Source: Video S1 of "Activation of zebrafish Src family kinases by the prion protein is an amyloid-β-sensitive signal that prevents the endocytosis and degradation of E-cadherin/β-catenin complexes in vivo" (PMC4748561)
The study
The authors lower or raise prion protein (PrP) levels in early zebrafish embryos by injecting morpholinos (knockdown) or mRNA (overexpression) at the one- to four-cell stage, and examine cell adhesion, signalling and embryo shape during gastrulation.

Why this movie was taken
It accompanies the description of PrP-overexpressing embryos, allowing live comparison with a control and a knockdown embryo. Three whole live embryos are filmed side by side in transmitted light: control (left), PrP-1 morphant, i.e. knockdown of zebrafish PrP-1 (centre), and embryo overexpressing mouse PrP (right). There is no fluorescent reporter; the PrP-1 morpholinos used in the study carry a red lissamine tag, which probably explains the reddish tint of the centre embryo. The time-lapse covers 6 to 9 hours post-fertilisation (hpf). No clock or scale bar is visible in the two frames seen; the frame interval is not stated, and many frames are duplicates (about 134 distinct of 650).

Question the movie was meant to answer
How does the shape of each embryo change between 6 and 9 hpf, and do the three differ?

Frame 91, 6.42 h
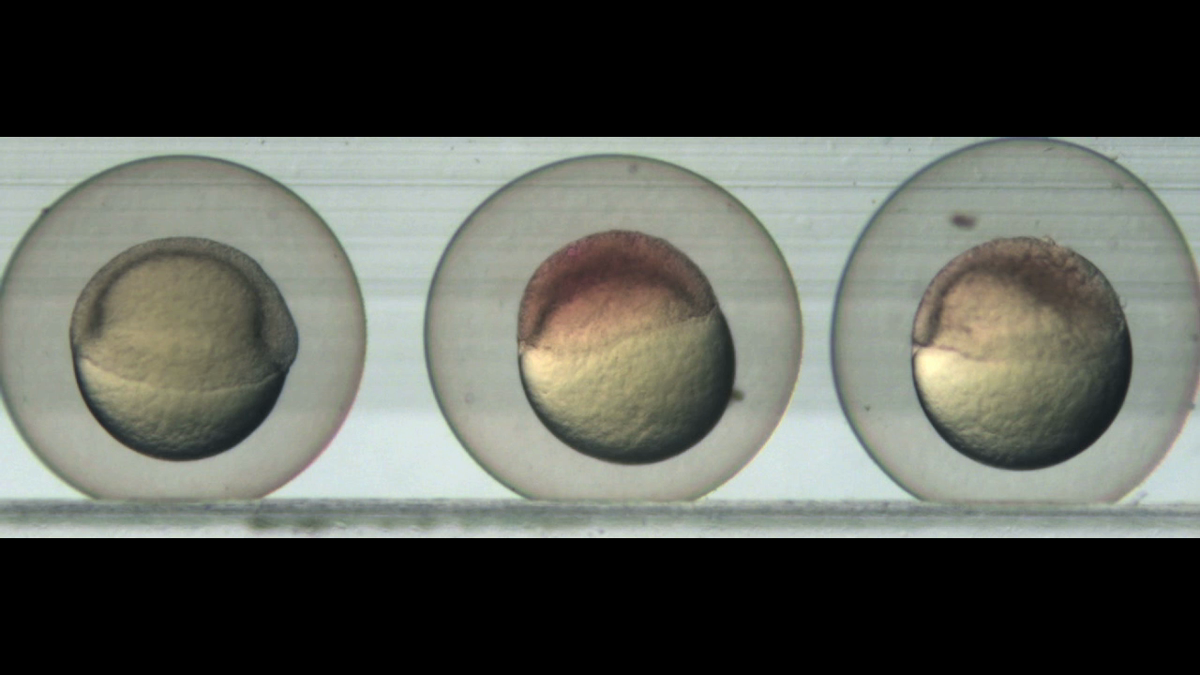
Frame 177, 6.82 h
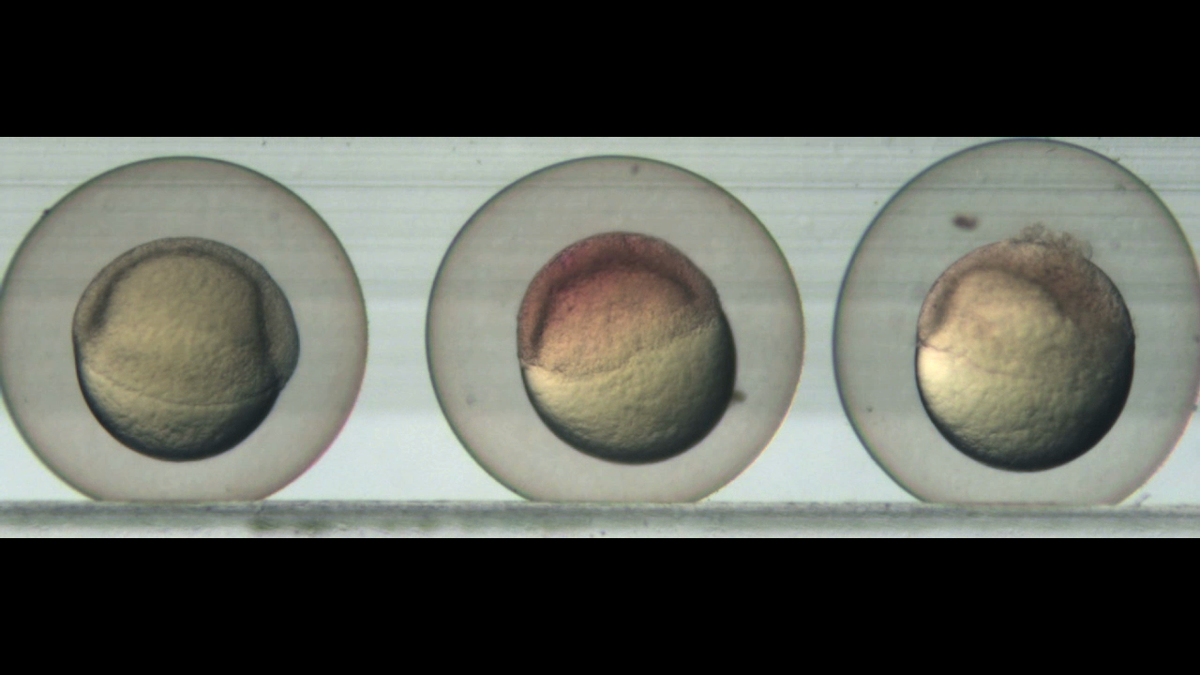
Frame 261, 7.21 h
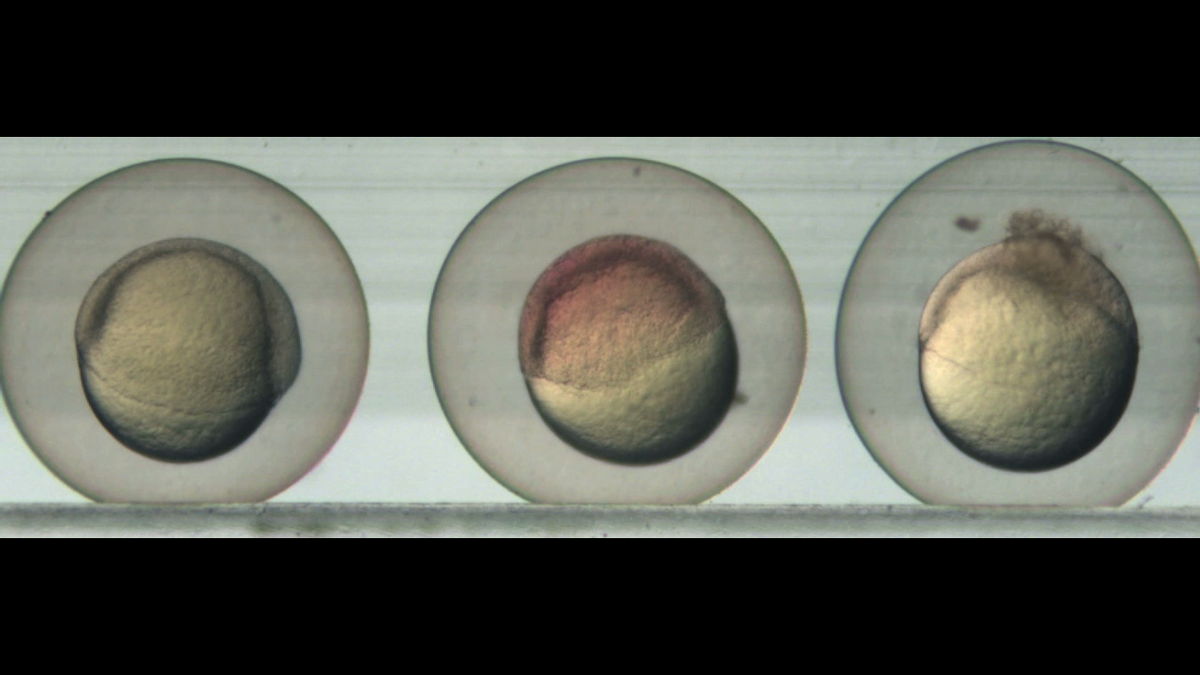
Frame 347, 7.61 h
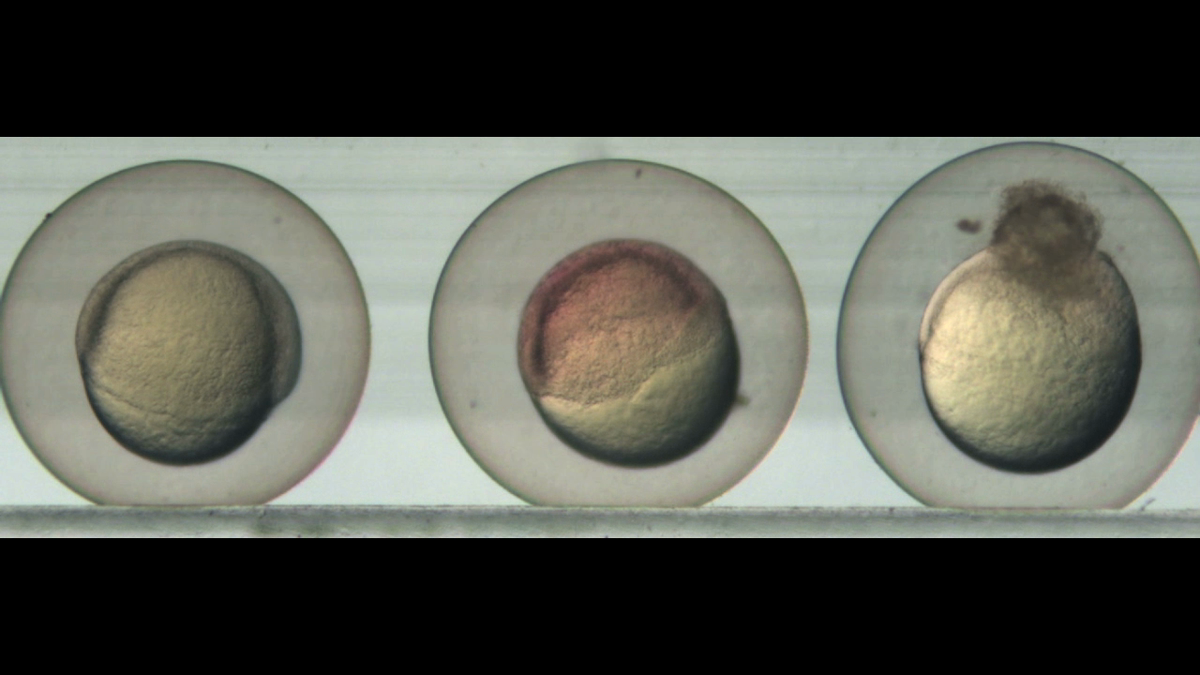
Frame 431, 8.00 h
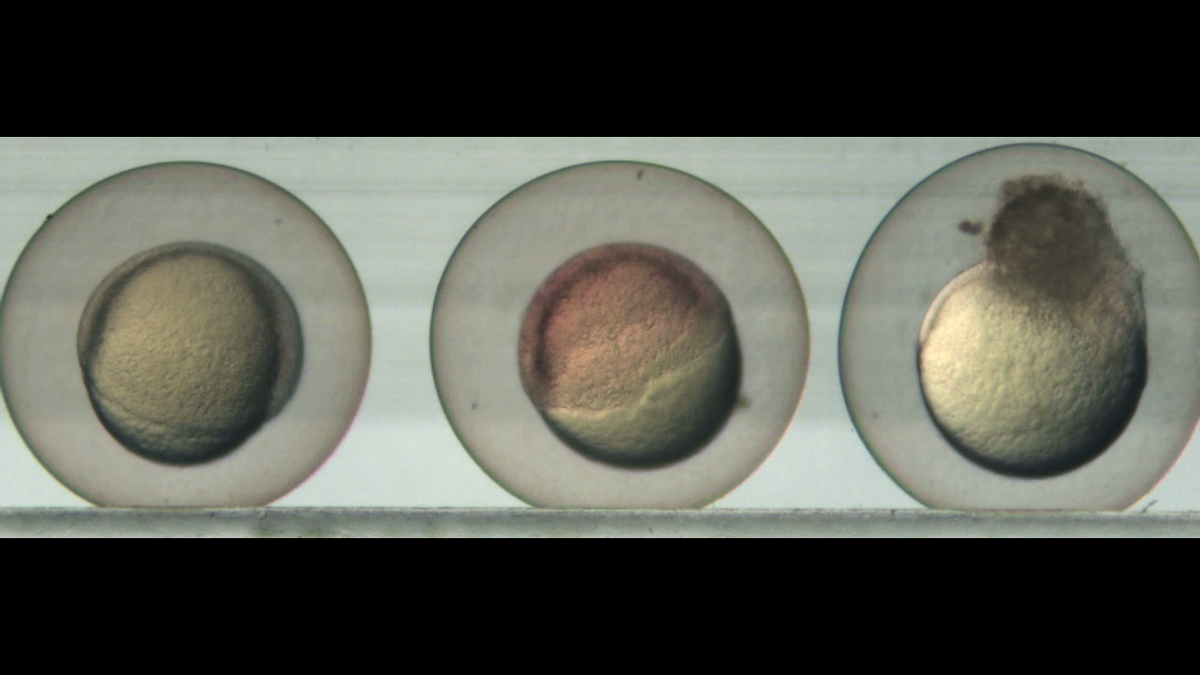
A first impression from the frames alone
Deep cells retreat toward the animal pole while the thin margin line stays near the equator. Between about 6.94 and 7.28 h the lower border of the thick tissue becomes sharp and moves up, baring yolk, while the fine line that probably marks the enveloping layer or yolk syncytial layer margin stays in place. This suggests that the deep cells uncouple from the covering layer and yolk before the surface edge fails. Deep-cell epiboly can lag separately from enveloping-layer epiboly in E-cadherin mutants. Here the deep cells actually reverse and do so as a coherent mass, which points toward excess deep-cell cohesion or contraction plus lost attachment, rather than general loss of adhesion.

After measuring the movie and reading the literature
Embryo's inner cells spill out through its top
In the one filmed zebrafish embryo overproducing prion protein, inner cells were already escaping near the top before the inner tissue drew back from the side, while a thin line that is probably the edge of the outer skin kept creeping downward.

This rests on one PrP-overexpressing embryo (1 of 1), with neither sign in the control or morphant. The decisive tests, a covering-layer marker, a control-mRNA embryo and replicates, cannot be run here, so cause and mechanism are untested.

The first reader saw thick tissue withdraw while a thin line stayed, and proposed that deep cells uncouple and retreat before the surface fails. The withdrawal is real. By eye the right-hand border sharpens and rises over about frames 221-291. On that flank luminance is flat to frame 221 and rises from 241. Very dark tissue in the upper disc falls from 5093 px at frame 141 to 2762 at 241. The embryo circle is nearly stable and there is no splice.

Two parts need correcting. The line is not static: on 5 of 5 meridians it moves 9-15 px vegetally between frames 181 and 301, more than the drift. That fits a blastoderm margin better than a yolk crease, but no marker proves it. The surface had also already failed: blebs are present from frame 1, rounded cells lie outside by 131-167, and the mask separates PrP from control from frame 181 (327 against 103 px; morphant 0), though not at 161 (97 against 90). A plug later emerges there, leaving a thin shell over the left yolk until rupture near frame 607.

So deep cells probably leave through an animal-side hole while the margin advances. Several results limit this. To frame 221, inside area lost is about three times the outside area gained. Inside dark area partly recovers after 241. Inside thinning starts close to the first escape, so only the right-flank retreat is clearly later. The tint measure shows no retreating border. Thinning or optical change must contribute, and cohesion is not excluded as a helper. The origin of the hole (crowding, weak epithelium or injection wound) is unknown.

The paper reports dorsal accumulation, mechanical stress and bursting, citing this video. Figs 5-7 show earlier stages or later outcomes, not this sequence; supplementary figures could not be seen. Separate deep-cell and covering-layer epiboly is known after cofilin1 loss, and animal-pole disintegration in syne2b mutants. Betty boop bursts from margin constriction instead.

What is left as new is an order of events within a reported burst, in one embryo.

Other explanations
1. First reader: hypercohesion or contraction pulls deep cells animalward before the surface fails. For: compact plug; the paper measures raised mature E-cadherin at 6 hpf; inside thinning (141-161) begins close to the first escape. Against: cells are already outside before the right-flank retreat; first escapers are loose and rounded; cohesion is not measured. About 15% as sole cause; about 35% as contributor.
2. Cells thin out, redistribute, die or change refraction rather than leave. For: area imbalance to frame 221, pale left wedge, fading tint. Against: most dark tissue is in the plug by 381-541. About 15% as main cause; likely a contributor.
3. Margin over-constriction squeezes cells out, as in betty boop. For: margin near the equator, later yolk burst. Against: no equatorial furrow seen before 607; opening is animal-side. About 5% as main cause.
4. Rotation, focus or drift. Against: circle stable, sharpness smooth in all three embryos. For: rotation in depth is not excluded and a reorganisation occurs at 241. About 5%.
Separate question, origin of the breach: dorsal crowding, weak epithelium or an injection wound. Blebs are present from frame 1, so the movie cannot choose.

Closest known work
Nearest: PMC4748561 (source, opened): same embryo, bursting already reported and attributed to cell accumulation. What is left as new is only the order: animal-side escape, then right-flank retreat, with the line still advancing, in one embryo.
PMC8248263 (opened): about 12% of MZsyne2b embryos show blastoderm disintegration 'usually occurring around the animal pole region'. Nearest outside morphology; different gene and several disintegrated regions.
PMC3008747 (opened): cofilin1 knockdown stops deep-cell but not EVL epiboly. Same uncoupling; lag rather than exit in passages read.
PMC2700972 (opened): epcam mutants, EVL integrity and deep-cell attachment; yolk extruded at the vegetal side.
PMC2652113 (opened): betty boop, margin constriction bursts the yolk; different site and cause.
PMC8034978 (opened): rab25, delayed deep-cell and EVL epiboly equally; no spill in passages read.
PMC3729945 (opened): same overexpression, asymmetric gastrulation at 6 hpf; later fate not described in passages read.
PMC2653553 (id from memory, not in the open collection): not read, so an earlier description of this burst cannot be excluded.

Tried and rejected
Red/green ratio as a tint-based cell marker: follows the morphant margin downward but gives no sharp PrP border. Circle-based outside area: control scores 931-3578 px because its blastoderm overhangs the fitted yolk circle; in a check control and morphant fits were mis-seeded. Not used. Whole-embryo mask: used only for frames 181-221; at 161 it does not separate PrP from control, and from 241 it merges with background. Inside dark area after 241: not used as emptying, because the plug overlaps the disc. Focus and drift as causes.

